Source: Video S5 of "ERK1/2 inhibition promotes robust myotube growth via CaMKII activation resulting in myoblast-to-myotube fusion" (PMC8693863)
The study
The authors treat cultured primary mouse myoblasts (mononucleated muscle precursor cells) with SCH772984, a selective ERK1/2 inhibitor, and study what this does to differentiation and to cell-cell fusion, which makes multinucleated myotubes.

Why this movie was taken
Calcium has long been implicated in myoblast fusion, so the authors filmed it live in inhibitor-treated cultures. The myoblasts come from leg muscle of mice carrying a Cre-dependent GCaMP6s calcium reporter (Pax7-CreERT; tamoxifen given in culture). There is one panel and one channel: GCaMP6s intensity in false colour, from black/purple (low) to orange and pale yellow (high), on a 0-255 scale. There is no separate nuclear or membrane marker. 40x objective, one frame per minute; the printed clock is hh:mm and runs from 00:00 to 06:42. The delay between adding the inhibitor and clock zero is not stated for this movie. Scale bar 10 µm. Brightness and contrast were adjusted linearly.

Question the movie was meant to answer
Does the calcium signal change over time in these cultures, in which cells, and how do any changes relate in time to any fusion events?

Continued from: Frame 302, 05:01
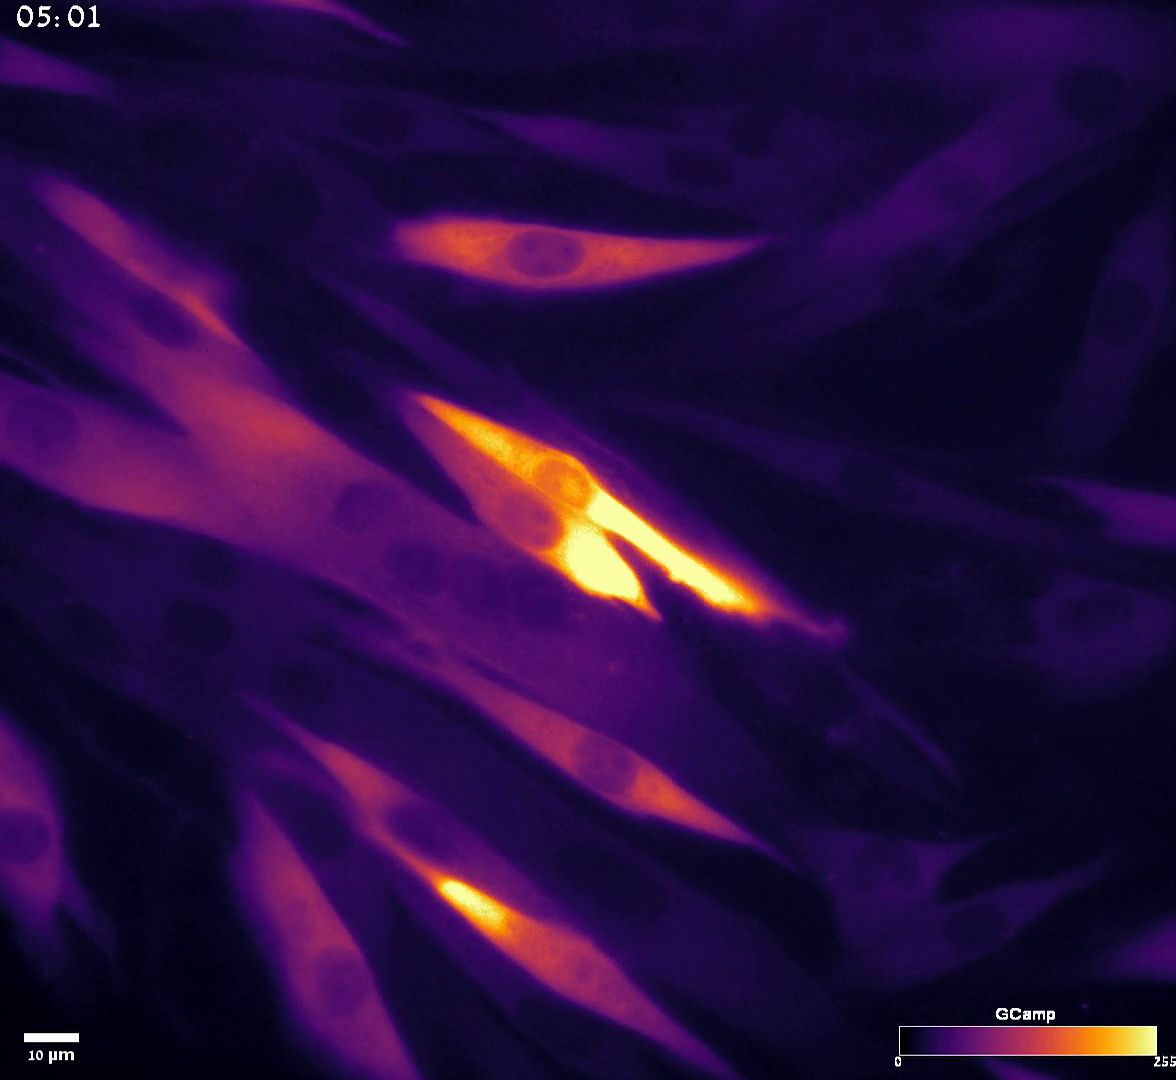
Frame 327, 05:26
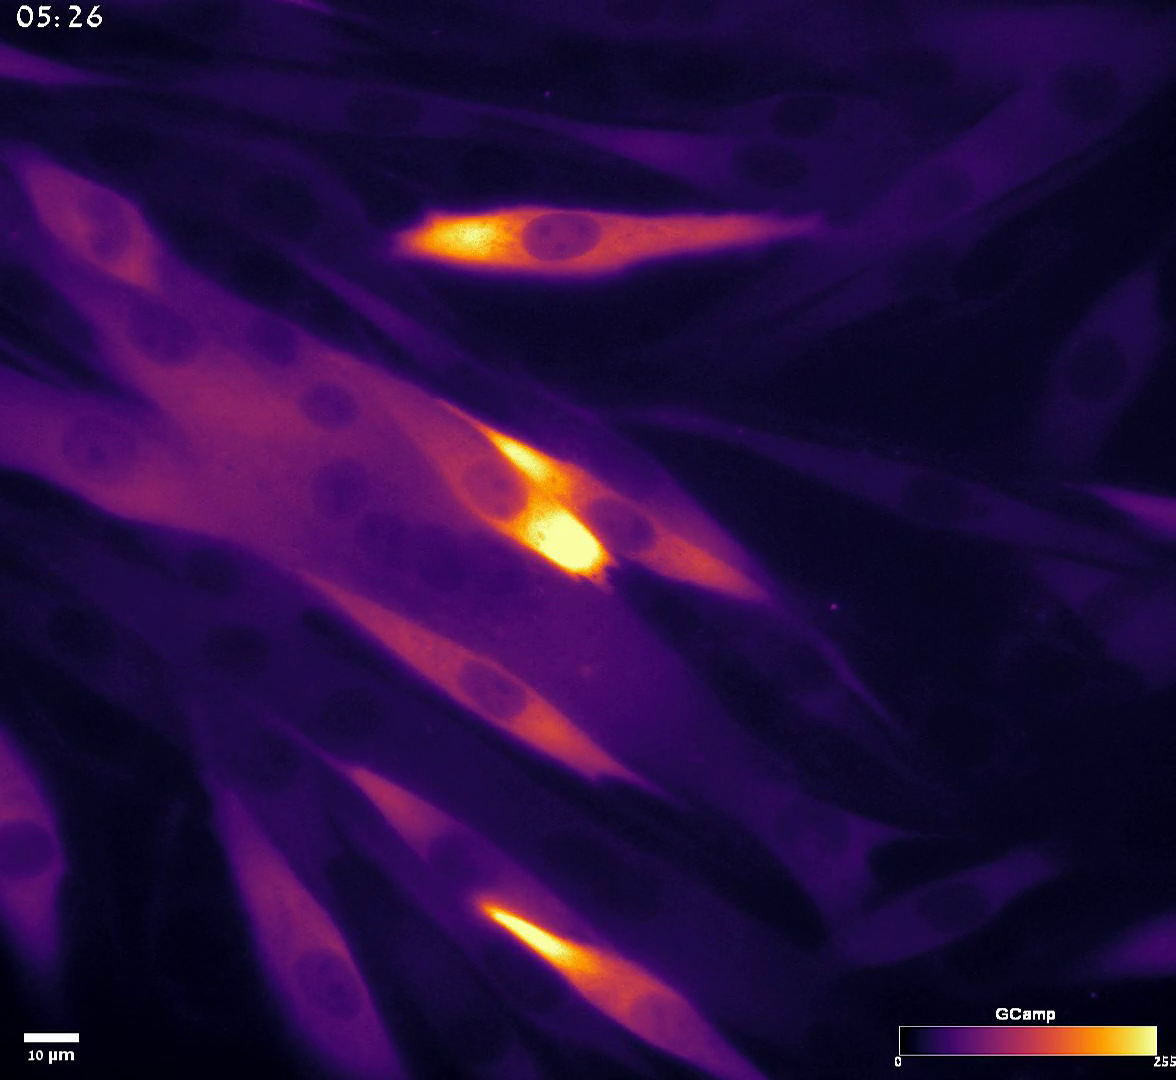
The central spindle myoblast's whole-cell calcium flash lasts no more than about a minute: at 05:02 its nucleus and far arm are back near their levels of 05:00, though a bright strip persists on its front side, where it overlaps the first cell. The return to the previous level argues against sensor having been lost by fusion, and fits calcium pumped back into stores or out of the cell. The far arm brightens again by 05:26. The first bright cell keeps its hot rear and pulls the tip in by about 12 µm, leaving a ragged edge.

The myotube has probably gained two more nuclei. Between 05:07 and 05:08 the end of a dim strip along its upper flank doubles in signal, and over the next few minutes sensor spreads along it, exposing two nuclei from one binucleated cell or two small ones. The myotube itself stays level before and during this step, so this addition shows no accompanying calcium rise. The far-left nucleus moves inward about 11 µm, supporting that cell's fusion.

The upper central cell, which earlier glided without a hot rear, brightens at its trailing end by 05:26 as it stretches forward. The lower migrating cell's rear stays bright while narrowing into a tail, so thickness alone is a poor explanation.

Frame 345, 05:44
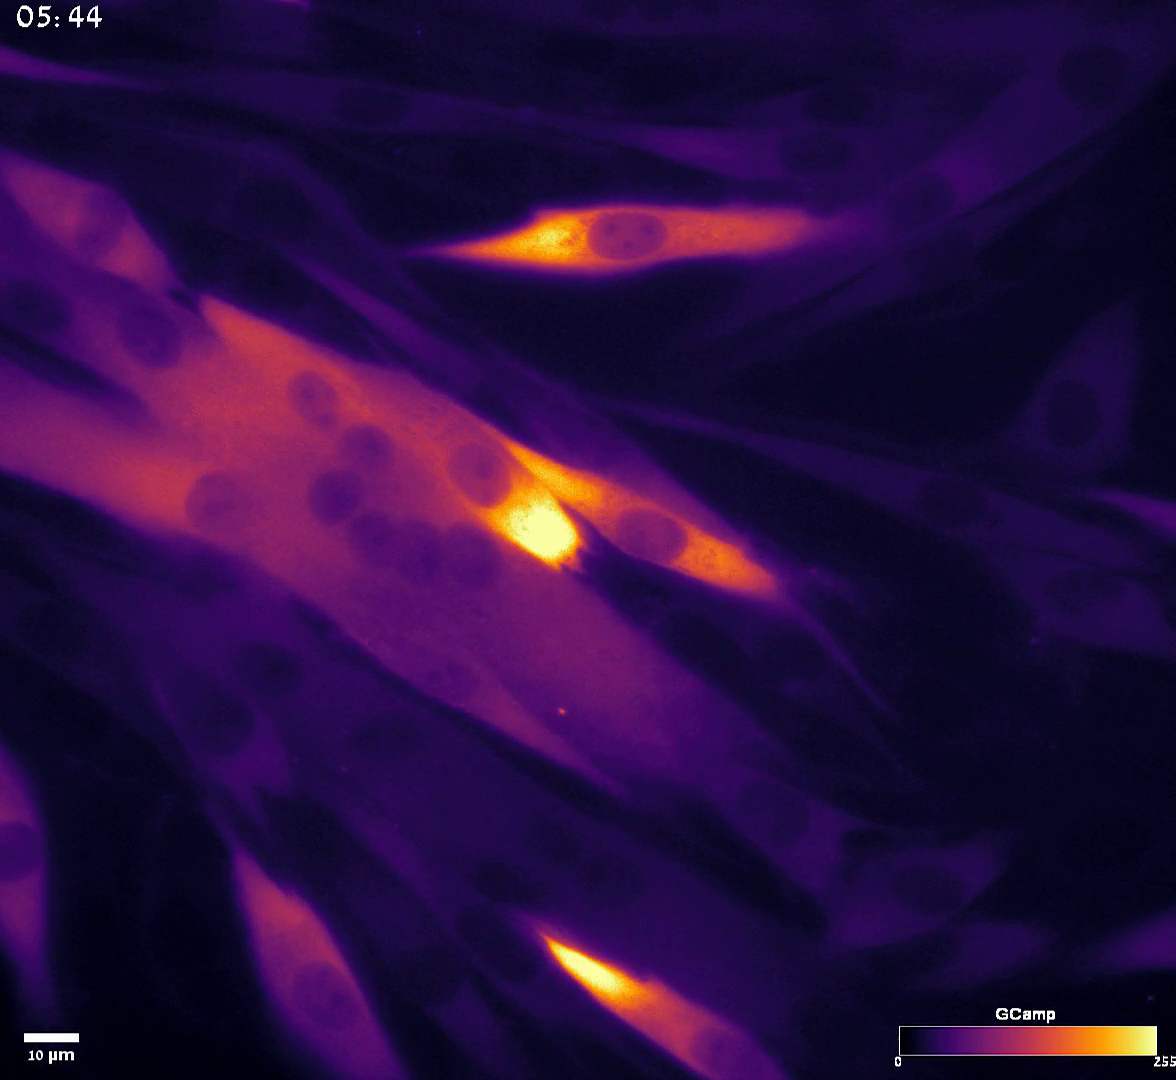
The myotube has probably absorbed the spindle cell along its lower flank, the one that had crawled in from the lower right. That cell keeps its outline and steady GCaMP6s through 05:42, starts losing signal at 05:43 and has lost most of its outline by 05:44, leaving a nucleus in cytoplasm close to the myotube's level. No flash precedes this in either partner at one frame per minute.

The myotube brightens from the same minute, 05:43, most strongly on the side away from the absorbed cell, and the two cells' summed signal rises by about a quarter. Sensor gained by fusion should be richest near its entry and should only be redistributed, so a myotube-wide calcium rise probably adds to it. At this sampling the rise and the opening cannot be ordered, except that neither visibly leads.

The far-left cell's nucleus travels about 24 µm steadily inward to join the cluster, strengthening the case for its fusion and fitting motor-driven transport.

A dark cleft opens between the first bright cell and the central spindle cell, confirming that they remain separate there. The first cell keeps its hot rear, but its front now blends with the myotube, leaving fusion unproven. The upper central cell crawls forward with a fluctuating bright rear.

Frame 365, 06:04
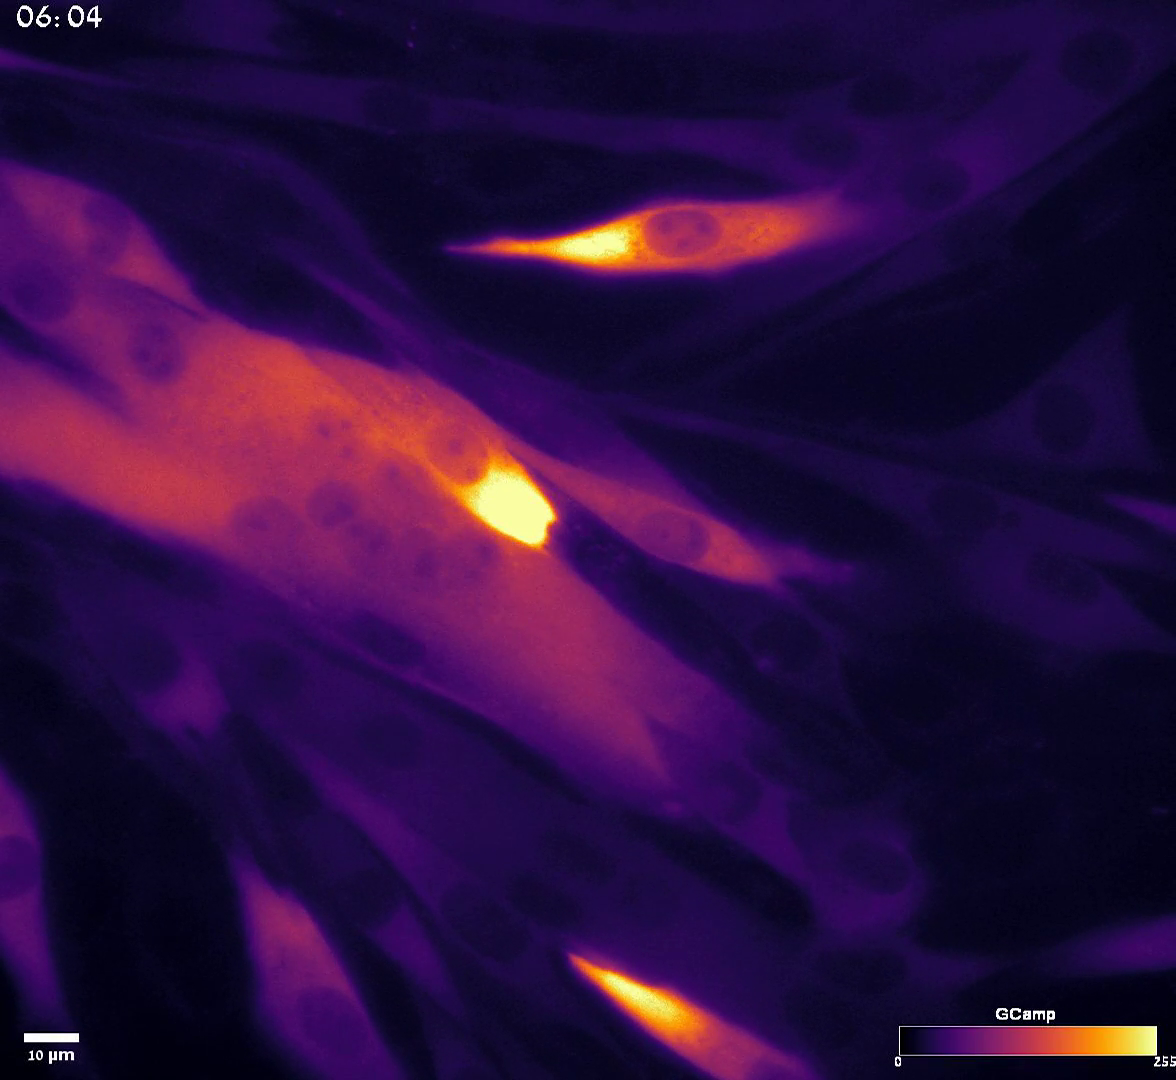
The myotube makes a second, sharper calcium rise. GCaMP6s is steady through 06:02, then climbs at 06:03 and 06:04 along the whole cell, including its far lower end, adding about a third to its total signal. Such a fast, cell-wide increase fits calcium released or let in throughout the myotube.

The central spindle cell dims by about a quarter one minute earlier, at 06:02, in its arm and front process. If a pore had opened into the myotube, its sensor would be diluted, but one small cell probably supplies too little to brighten so large a volume. The first bright cell, which its front process touches, brightens in its nucleus and rear from 06:02 and is another possible recipient. The spindle cell fluctuates on its own, so fusion with either is not secure.

The first bright cell's hot rear also enlarges and grades forward toward the myotube. That could mean shared cytoplasm, though overlap remains possible.

The upper central cell's rear brightens until about 05:57, then narrows and partly dims as its nucleus advances about 10 µm. This order again fits calcium-driven retraction, without visible fusion.

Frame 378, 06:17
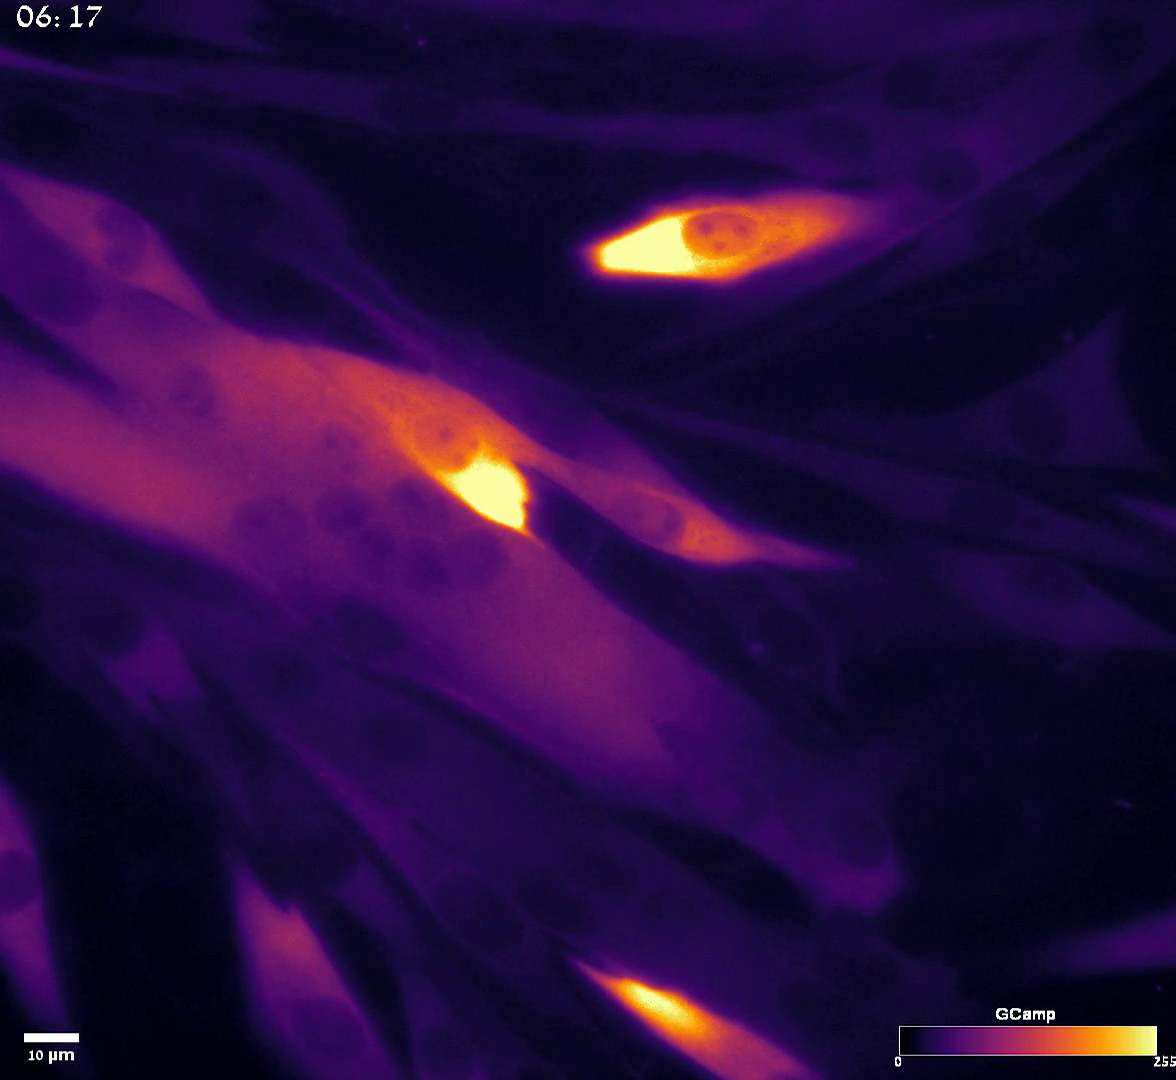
The myotube's latest calcium rise proves to be a flash of about two minutes: GCaMP6s falls back along its whole length between 06:04 and 06:05, then drifts slightly lower and fluctuates little. Sensor gained by fusion would not disappear in a minute, so the rise was mostly calcium, quickly pumped back into the ER/SR or out of the cell.

As the myotube fades, the central spindle cell keeps its own outline and a higher signal, even brightening in its far arm by about 06:14, so it has probably not fused with the myotube. The first bright cell stays brighter in its nucleus and rear after the myotube's flash ends, and its front stands out from the myotube again, so overlap probably explains much of the earlier blending, although its graded edge leaves this open.

One upper-flank nucleus moves about 10 µm toward the cluster, supporting its incorporation.

The upper central cell retracts its tail by about 25 µm while its rear brightens to saturation, mainly after 06:08. Shortening is under way before this renewed rise, so calcium may sustain contraction rather than start it; bunched cytoplasm must add to the signal.

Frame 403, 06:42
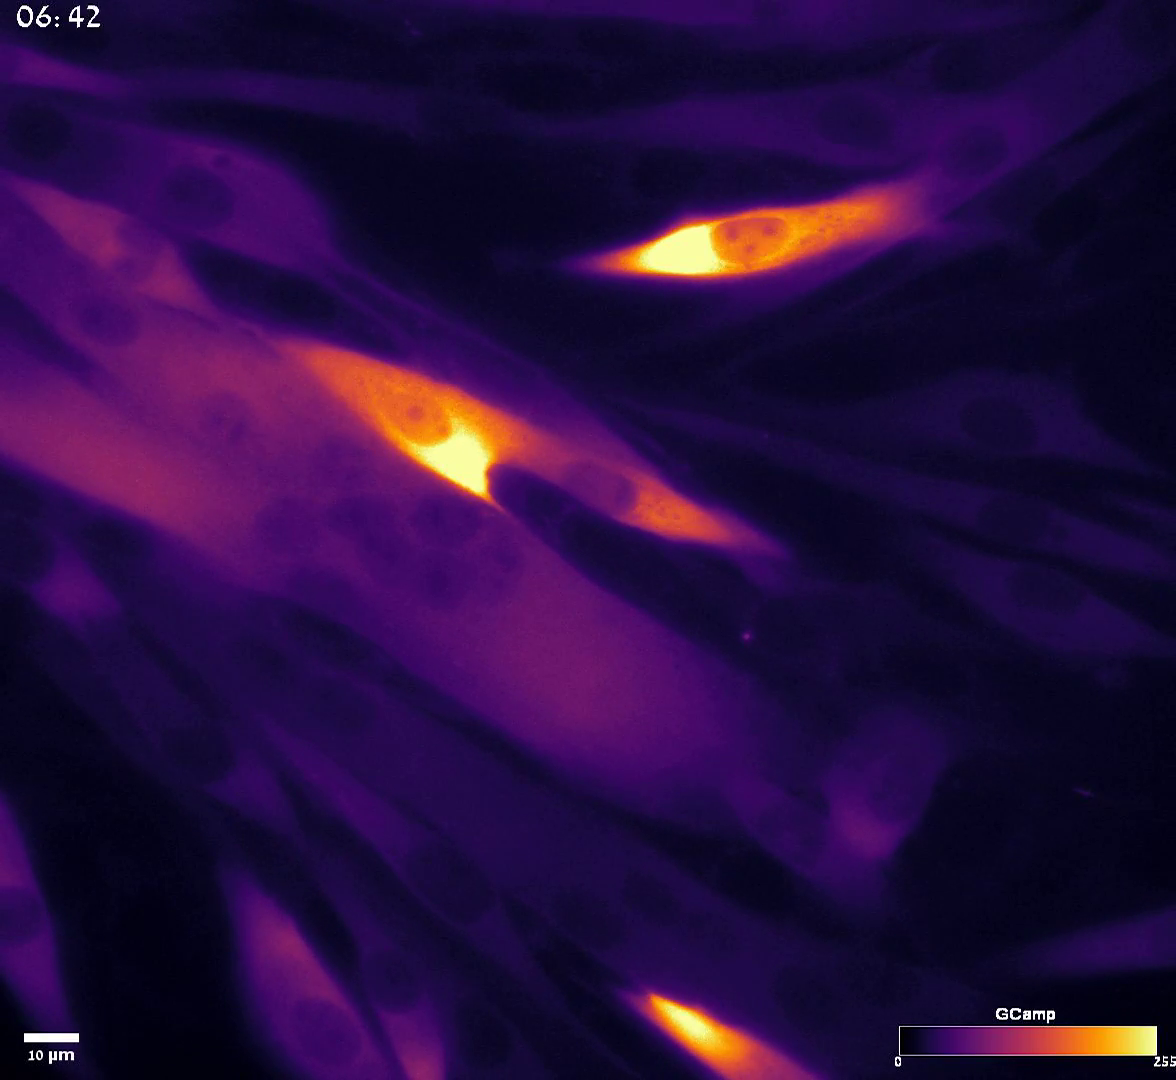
The upper central myoblast adds brief whole-cell calcium flashes to its already high rear signal. GCaMP6s jumps over the nucleus and front at 06:29 and again, close to saturation over the nucleus, at 06:34, each time falling back within a minute; the general level has eased slightly by 06:42. The nucleus advances only about 6 µm and the rear tapers without a fresh large retraction, so whole-cell calcium need not drive an immediate pull. No neighbour visibly fuses with it.

The first bright cell slides about 7 µm along the myotube with its rear still hot. Its front brightens into a clear outline while the myotube stays dim and steady, so it has probably not fused with the myotube. The central spindle cell follows about 10 µm and its far arm brightens; their blurred junction leaves fusion with each other unproven.

Inside the quiet myotube, an upper-flank nucleus moves about 8 µm toward the cluster, so nuclear gathering continues without a raised calcium signal.

Across the movie, calcium rises begin together with or just after some probable fusions, are absent at others, and recur in cells that do not fuse, so timing alone does not establish a trigger.

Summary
ERK1/2 inhibition should release myoblasts from proliferation into differentiation; they then adhere and merge into myotubes. The culture begins mostly mononucleated, with even, low to moderate GCaMP6s signals (00:00). Two dim cells at the upper right fuse at about 01:20 and keep their nuclei paired. Crawling cells develop rises behind the nucleus, some lasting a minute (second cell, 02:14-02:33) and one lasting hours (first bright cell), probably linked to myosin-driven tail retraction. A binucleated cell then probably takes in a dim flank cell (03:21) and the newcomer (03:26), with a local flash at the first contact and a steep, lasting, cell-wide calcium rise after the second. The resulting myotube probably adds a far-left cell (04:46), a nearly unlabelled cell (04:56), two upper-flank nuclei (05:08) and a lower spindle cell (05:43). Its calcium fades from about 04:46, rises again with the 05:43 fusion, flashes for two minutes at 06:03-06:04 and falls at once, while its nuclei gather into a cluster. Mononucleated cells also flash along their whole length without confirmed fusion (04:42, 05:01, 06:29, 06:34). Sensor mixing and lost boundaries indicate growth by fusion, but overlapping cells cannot be fully excluded.

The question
The movie answers partly. Calcium clearly changes over time, in selected cells: migrating myoblasts, mononucleated cells with one-minute flashes, and the growing myotube. No rise is seen in the myotube before its partners start losing sensor. At 03:21 the flash and the mixing appear in the same minute; after 03:26 the steep rise follows by about a minute; at 05:43 both start together. In the last two cases the joined cells gain more total signal than mixing alone should give, so calcium itself probably rises. The fusions at 01:20, 04:46, 04:56 and 05:08 show no clear flash or sustained rise. The first bright cell stays hot and in contact for hours without secure fusion. Calcium is therefore associated with some fusions, as an accompaniment or response, but neither trigger nor necessity is shown. Another movie of this study, in which a CaMKII inhibitor added to the ERK inhibitor leaves few large myotubes, supports a need for calcium effectors without timing it. Sensor transfer, thickness, saturation, one-minute sampling and the missing membrane marker limit the timing.

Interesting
1. Myoblasts keep high GCaMP6s behind the nucleus while crawling (01:48, 03:51, 06:42). Migrating cells, including C2C12 myoblasts, have a calcium gradient rising toward the rear that helps retraction (PMC7593626). I am fairly sure of the pattern but less sure of its cause here, since cytoplasm bunches there and some cells glide without it. A ratiometric sensor would correct for thickness; blocking calcium entry or myosin would test function.

2. The myotube's calcium rises start with, or a minute after, fusion at 03:21, 03:26 and 05:43, and its last flash ends within a minute (06:04-06:05), too reversible for gained sensor. Merging may itself set off calcium release, which could prepare the myotube for its next partner. The timing is clear to the minute; the purpose is a guess. Faster imaging with a membrane marker and a calcium-independent cytoplasmic dye, plus ryanodine- or IP3-receptor blockers, would resolve order and source.

3. Nuclei gather into a cluster, still moving while myotube calcium is low (06:42). Microtubule motors may centre them independently of calcium rises. The movement is fairly sure; the mechanism is inferred. Label nuclei, then perturb microtubules, dynein or kinesin-1, and separately buffer calcium.

